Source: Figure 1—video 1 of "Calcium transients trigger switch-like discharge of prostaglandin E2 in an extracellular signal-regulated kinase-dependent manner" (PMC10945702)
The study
The authors use fluorescent biosensors to follow signalling between neighbouring cells, in cultured Madin–Darby canine kidney (MDCK) epithelial cells and in the ear skin of living mice.

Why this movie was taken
It is part of the first, basic description of PKA activity in a confluent MDCK sheet, with no stimulus or drug described. The cells express Booster-PKA, a FRET biosensor for protein kinase A (PKA) containing the fluorescent proteins mKOκ and mKate2. Single panel, wide-field microscopy. The file opens with a greyscale mKOκ channel image, which shows the cells and their density (seeded at 2.4 × 10^5 cells/cm² for the matching figure). It later shows the mKate2/mKOκ ratio in pseudocolour, from dark (0.7, low PKA activity) to white (1.3, high PKA activity). The figure legend gives one image every 15 s; the printed clock reads 9m 00s at the end. The opening greyscale image has no clock. Scale bar 100 µm.

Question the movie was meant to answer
How does PKA activity behave over space and time in a confluent, unstimulated epithelial sheet?

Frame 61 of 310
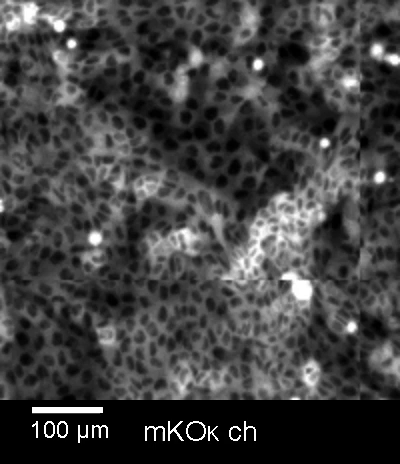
These MDCK cells, a kidney tubule epithelial line, have closed into a continuous sheet in which neighbours touch on all sides and can signal through junctions or through molecules they release. Inside each cell, Gs-coupled receptors drive adenylyl cyclase to make cAMP, which frees PKA's catalytic subunits; phosphodiesterases and phosphatases reverse the response. When PKA phosphorylates Booster-PKA, the sensor changes shape and mKOκ passes more energy to mKate2, so the mKate2/mKOκ ratio rises. With no stimulus described, the experiment asks whether PKA stays quiet, fluctuates cell by cell, or switches on in neighbouring groups.

For now, mKOκ alone shows the tissue rather than its signalling. The sensor fills the cytoplasm and is largely kept out of the nuclei, which appear as dark ovals, with no obvious cell-free gap between them. The sheet is uneven: small, tightly packed cells form intensely fluorescent patches, while a neighbouring region has larger, widely spaced nuclei, probably in flatter cells. The patches probably reflect higher sensor expression or thicker cells, and cannot be read as high PKA activity. The scattered, very bright round bodies are probably rounded cells, perhaps dying, extruded or dividing; one still image cannot tell which.

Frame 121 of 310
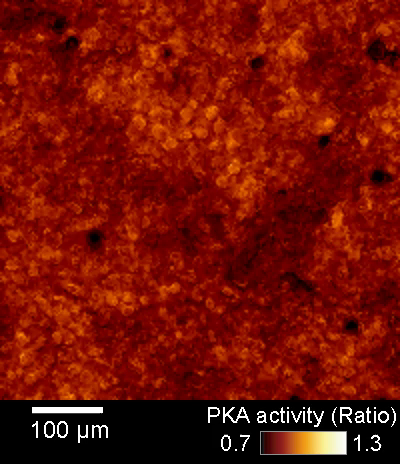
Without added stimulus, PKA is mostly at a low basal level across the sheet: the mKate2/mKOκ ratio stays in the lower to middle part of its range, and no cell cluster stands out with strong activation. Cyclases and phosphodiesterases are probably holding cAMP near a low steady state, with modest differences between cells. The switch from mKOκ to ratio is a change of readout, so it does not show PKA changing over time.

The ratio supports the earlier caution about the strongly fluorescent, crowded patch, which now reads lower than its surroundings. The region with large, widely spaced nuclei reads slightly higher, perhaps reflecting cell density or spreading, but many of its raised spots lie over nuclei. There the sensor is scarce, so background could inflate the ratio. Most of the rounded bodies read lowest; dying cells short of ATP could do this, as could mKOκ saturation.

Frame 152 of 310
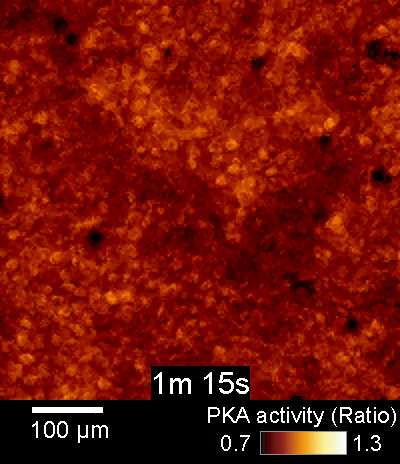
PKA stays at its basal level across the sheet for the first 75 s of clock time: no cell or group of neighbours shows a sustained rise, and nothing spreads. Gs-driven cAMP production and its breakdown, along with phosphorylation and dephosphorylation of the sensor, are probably close to balance. In other cells, sensors of this kind typically respond to a cAMP surge within tens of seconds to a few minutes, so images every 15 s should catch a strong activation.

The regional differences hold too. The area with widely spaced nuclei remains slightly higher and the crowded patch lower, which fits lasting differences in cell state, or in sensor brightness and background, better than passing signals. Individual cell-sized spots brighten and fade from one image to the next without a consistent course, so they could be measurement noise. The low-reading rounded bodies stay almost in place, and the cells beside them show no clear response.

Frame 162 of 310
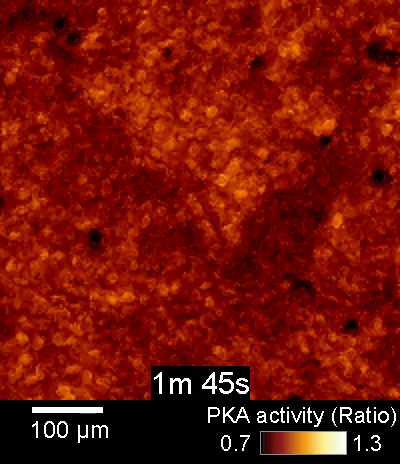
PKA is probably beginning to switch on in a small group of neighbours. The sheet is still basal at 1m 30s, but at 1m 45s the ratio is up by about 0.05 across a patch roughly 80 by 100 µm, around a dozen or more cells. The gain is small, yet it is larger and more coherent than the flicker elsewhere, which moves single cell-sized spots and averages out over a patch this size.

The patch covers the narrow end of the region of widely spaced nuclei and the brighter, elongated cells just beyond it. It therefore crosses the border between two areas whose resting ratios differ, as a signal passing between neighbours would, whereas the regional contrast itself has not changed. A shared stimulus, either a released ligand or something passed through junctions, is a better explanation than several cells fluctuating together by chance, but one image cannot show whether the rise will last. The rest of the sheet, including the crowded patch, stays at rest, so the rise starts from a baseline that held steady for a minute and a half.

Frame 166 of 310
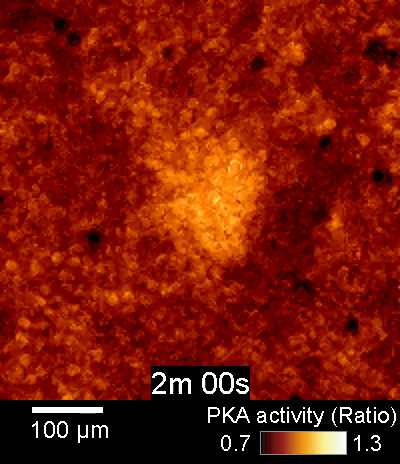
A group of neighbouring cells has now switched on PKA together, confirming the faint rise seen at 1m 45s. By 2m 00s the responding patch is about 180 µm across, probably several dozen cells, and the ratio has climbed by about 0.22 at the middle, while the rest of the sheet stays basal. Nuclei stand out less there, as expected if the rise is in the cytoplasm, where the sensor sits.

The rise is strongest in the middle and fades outward on all sides, suggesting a shared signal from a local source. My guess is that one cell released a small diffusible ligand, perhaps prostaglandin E2, that raised cAMP through Gs-coupled receptors around it; in other experiments a single stimulated MDCK cell discharged prostaglandin E2 and activated PKA radially in its neighbours (PMC11496778). A molecule of that size could diffuse this far within seconds; cAMP passing through junctions would probably be slower. No rounded body marks the centre, so the trigger is unseen.

The crowded patch looks spared, with a sharp edge, but its near cells have risen about as much as other cells equally far from the centre. The edge is sharp mainly because the patch starts from a lower ratio.

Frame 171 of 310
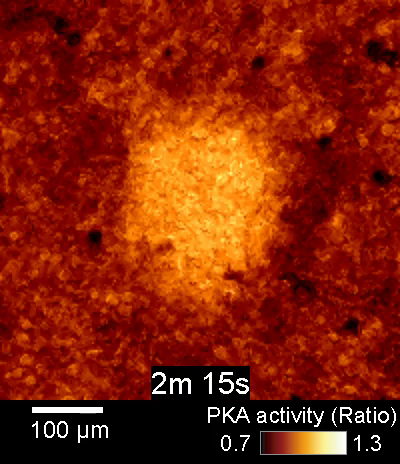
The activation is both spreading and strengthening. PKA has switched on in another ring of cells, so by 2m 15s the responding group is about 260 µm across, its radius having grown by roughly 40 µm in 15 s, or close to 3 µm/s. The edge has advanced on every side, reaching furthest past the narrow end of the original patch. This fits a ligand still diffusing outward from a brief release, plus the time each cell needs to make cAMP and phosphorylate the sensor. A relay, in which activated cells release more signal, remains possible; it would be expected to keep advancing at a similar speed, whereas a single release should slow and stall.

The response is still graded. The rise is about 0.24 at the centre, where cells have nearly levelled off, 0.17 at 80–100 µm and 0.06 at 120–140 µm, so outer cells are either later or receiving less ligand.

The near side of the crowded patch has now risen by as much as, or more than, cells elsewhere at the same distance, so these cells respond well. Small low-reading notches remain near the border, and distant cells stay basal.

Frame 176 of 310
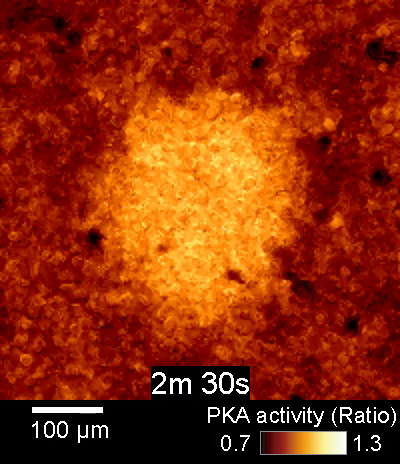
PKA is still recruiting new cells at the rim, while the cells activated first are levelling off. By 2m 30s the responding group is about 325 µm across, its radius having grown by just over 30 µm in 15 s, or about 2.2 µm/s. That is a little slower than the previous step, at about 2.7 µm/s. Slowing is what diffusion from a single release predicts, but one modest change does not exclude a relay.

The ratio at the centre has risen only slightly, to about 1.02, well below the top of the scale, while cells 80–100 µm out have caught up to nearly the same value. Cyclase output and cAMP breakdown, or sensor phosphorylation and dephosphorylation, are probably approaching a new balance; saturated receptors or sensor could also cap the rise.

The two low-reading notches are now surrounded by active cells, and one has nearly filled in. The signal evidently got past them, which suits an extracellular ligand, although it could also have gone through neighbouring cells. The front is crossing the crowded patch too: its nearer cells have risen strongly, while those on its far side are only slightly behind cells elsewhere at that distance.

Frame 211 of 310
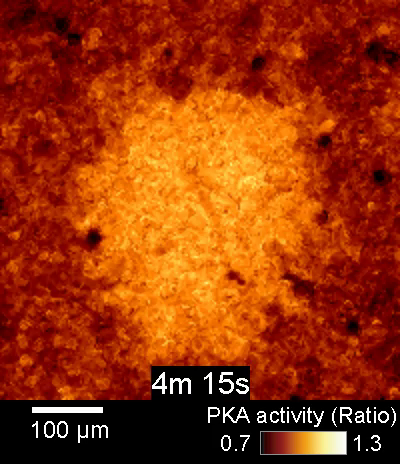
The PKA wave has stopped recruiting cells, and those already switched on are beginning to turn down. The rim slowed step by step, from about 2 µm/s to 1.2 and then 0.6 µm/s by 3m 00s, and stopped at about 3m 15s with the responding group roughly 390 µm across, probably some 200–300 cells; distant cells are still basal. This deceleration favours a single release over the self-sustaining relay I left open. In confluent MDCK cells, prostaglandin E2 signalling is reportedly confined mostly to the basolateral spaces beneath the tight junctions (PMC11496778), so the ligand may simply be diluted among more and more cells until it no longer drives cAMP.

The response peaks at about 3m 15s, and by 4m 15s cells near the centre have lost about a tenth of their rise and those toward the rim nearly a fifth, while the border has barely retreated. Phosphodiesterases and phosphatases are probably starting to win as ligand disperses or receptors desensitise, making decay much slower than onset.

One low-reading notch deep inside the group has risen only about a third as much as its neighbours. It adjoins the brightest cells and a seam between image tiles, so a poor sensor signal is as likely as cells that cannot respond.

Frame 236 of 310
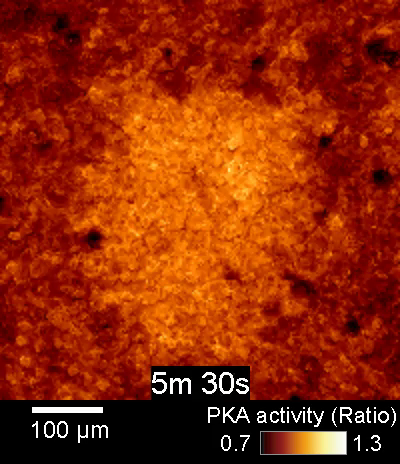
PKA activity is now winding down across the whole group. From 4m 15s to 5m 30s the ratio falls in small, steady steps, taking the mean rise from about 85% of its peak to about 60%, and no new cells join. Distant cells barely change, so this is a real decline in the responders rather than bleaching or drift across the field.

The group fades largely in place: its outline softens because rim cells, which rose least, are a little ahead, at just under 60% of their peak compared with about two-thirds at the centre, but no edge sweeps inward. That suggests each cell is ending its own response, with phosphodiesterases lowering cAMP and phosphatases resetting the sensor. The sensor may lag behind cAMP, so the ligand could have dispersed earlier.

A cluster about 40 by 100 µm, off-centre inside the group, reads highest. It already read higher before the activation, and it has lost the same share of its rise as the cells around it. It therefore reflects a higher resting ratio, not a larger ligand dose or slower resetting. The inner notch stands out less, mostly because its neighbours have dropped.

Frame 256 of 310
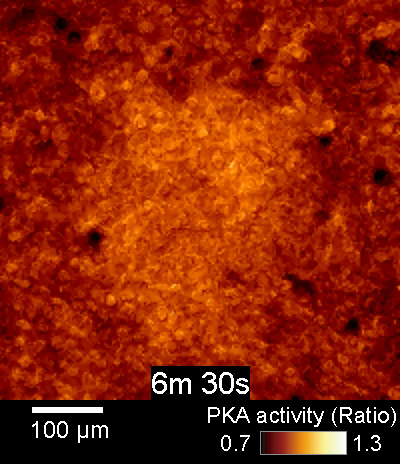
The responding cells are still shutting PKA down, and no cells are being recruited. Between 5m 30s and 6m 30s the mean rise falls from about 60% to about 45% of its peak, passing the half-way mark at about 6m 15s, while distant cells stay near basal. The group took about a minute and a half to switch on but about three minutes from its peak to lose half its rise, as expected if phosphodiesterases and phosphatases are slowly clearing cAMP and resetting the sensor with little ligand left to drive them.

Round, nucleus-like spots are starting to reappear inside the group, the reverse of their loss at onset, which suggests the surrounding cytoplasmic sensor is on its way back to its resting state. The flank beside the low-reading notches blends into its surroundings sooner than the middle. Its cells had responded about as strongly as the middle, so this reflects a lower resting ratio and a slightly faster decline.

The off-centre cluster still reads highest but, like the rest of the group, keeps just under half of its rise, so it needs no separate explanation from dose or resetting.

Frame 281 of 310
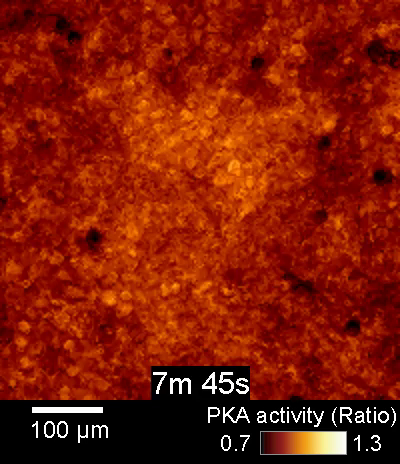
PKA is still declining toward rest, and cells across the group are doing so almost in step. From 6m 30s to 7m 45s the mean rise falls from about 45% to about 30% of its peak, and no new cells join. Round, nucleus-like spots now stand out clearly inside the group, as expected if the cytoplasmic sensor is resetting there.

To the eye the two halves part company: the half around the inner notch sinks nearly into the surrounding sheet, while the half containing the off-centre cluster stays raised. Measured against where each began, however, both keep about a third of their rise. The half that looks brighter lies over the widely spaced nuclei, where the ratio was higher before the activation, so the contrast is the old resting pattern showing through again. There is thus no sign of weaker phosphodiesterase or phosphatase activity in the cluster. Similar fractional decay in cells that rose by different amounts suggests that ligand loss and cAMP breakdown run at similar rates across the group. No sharp edge retreats, so each cell still appears to shut down locally.

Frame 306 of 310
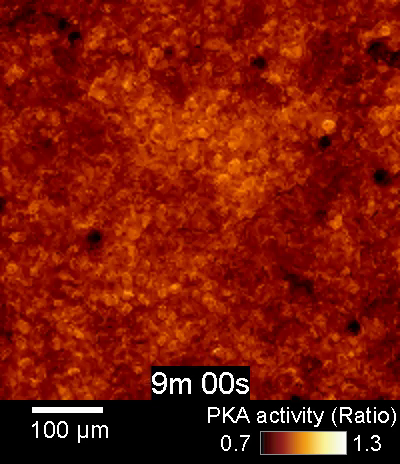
PKA is close to rest but not fully back by 9m 00s, and no second activation has appeared. About a fifth of the rise remains across the group, in similar proportion in the half around the inner notch and the half with the off-centre cluster. At the level of single cells this is hard to tell from flicker; averaged over the group it is clear, because distant cells have not drifted.

The raised area that still catches the eye tapers to a narrow end and matches the region of widely spaced nuclei seen before activation. That higher resting ratio follows sensor brightness in cells that never responded too: the dimmest places read highest and the brightest lowest. It is therefore likely to be at least partly background in dim cells rather than greater resting PKA activity.

Over nine minutes, this unstimulated sheet was mostly quiet, with one transient, multicellular PKA activation that spread within about 90 s and was still fading nearly six minutes after its peak. That fits a brief pulse of diffusible ligand, with dispersal, phosphodiesterases and phosphatases ending the response. The ligand and its source cell remain unidentified, and one event cannot give a frequency.

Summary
In this confluent MDCK sheet, PKA rests low while cAMP production by cyclases roughly balances its breakdown by phosphodiesterases. Booster-PKA stayed at baseline through 1m 30s. At 1m 45s a faint rise appeared across about 80 by 100 µm, and by 2m 00s a patch of neighbours about 180 µm across had switched on together. The front moved outward at about 2.7 µm/s, slowed at every step, and stopped by 3m 15s with the group about 390 µm across, while distant cells stayed basal. The centre levelled off early. After the peak at about 3m 15s the group faded largely in place, falling to half by about 6m 15s; about a fifth of the rise was left at 9m 00s.

Fast, decelerating spread, a stall and slow local decay fit one brief release of a diffusible ligand acting through Gs-coupled receptors, perhaps prostaglandin E2. In separate experiments, a stimulated MDCK cell discharged prostaglandin E2 and activated PKA radially in its neighbours, mainly through the basolateral space (PMC11496778). Dispersal, phosphodiesterases and phosphatases would then end the response. The ligand, its source and its trigger were not visible here, and a short-range relay or a junctional contribution is not excluded.

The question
Without added stimulus, PKA in the sheet is mostly quiet but can switch on transiently in a large group of neighbours. Frame 152 shows the baseline, frame 162 the first faint rise, frames 166–176 the outward spread, frame 211 the stalled border and early decline, and frames 236–306 the return toward rest. Spread took about a minute and a half; decay took more than five minutes.

The movie answers the question clearly for the shape and timing of this event, but only partly overall. One event in nine minutes gives no frequency, typical size or preferred site. The ratio also cannot identify the messenger, and single-cell fluctuations could not be separated from noise.

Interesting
1. Shared ceiling, limited reach. Across the inner part of the group cells rose to about the same ratio, near 1.02, whether their sensor was dim or bright, yet the mean rise dropped from about 0.20 at 130 µm from the centre to 0.04 at 210 µm. This could mean a steep dose response, or a saturated receptor or sensor. Fairly sure of the pattern, unsure of the cause. Test: release graded ligand doses locally and image a cAMP sensor.

2. Decay nearly in step. Different parts of the group lost similar fractions of their rise, with the rim only slightly ahead of the centre. That points to resetting within each cell at a common rate, or to ligand disappearing everywhere at once. Fairly sure of the pattern. Test: block receptors or phosphodiesterases at the peak and compare decay at centre and rim.

3. Baseline follows sensor brightness. Dim cells with widely spaced nuclei read higher at rest, and the bright crowded patch lower, yet the crowded patch rose the most. The apparent sparing of that patch and the apparent persistence of an off-centre cluster both came from this resting pattern. Very sure of the pattern; background in dim cells is the likeliest cause, but real differences in resting PKA activity are possible. Test: background-controlled imaging of a phosphorylation-dead sensor, PKA inhibition, and controlled seeding densities.

4. Source. A companion movie of MDCK cells shows a calcium flash in a cell or two near the centre of a similar PKA patch, about 20 s before the patch appears. The same trigger here is a guess. Test: image calcium and PKA together in this sheet and block prostaglandin synthesis.

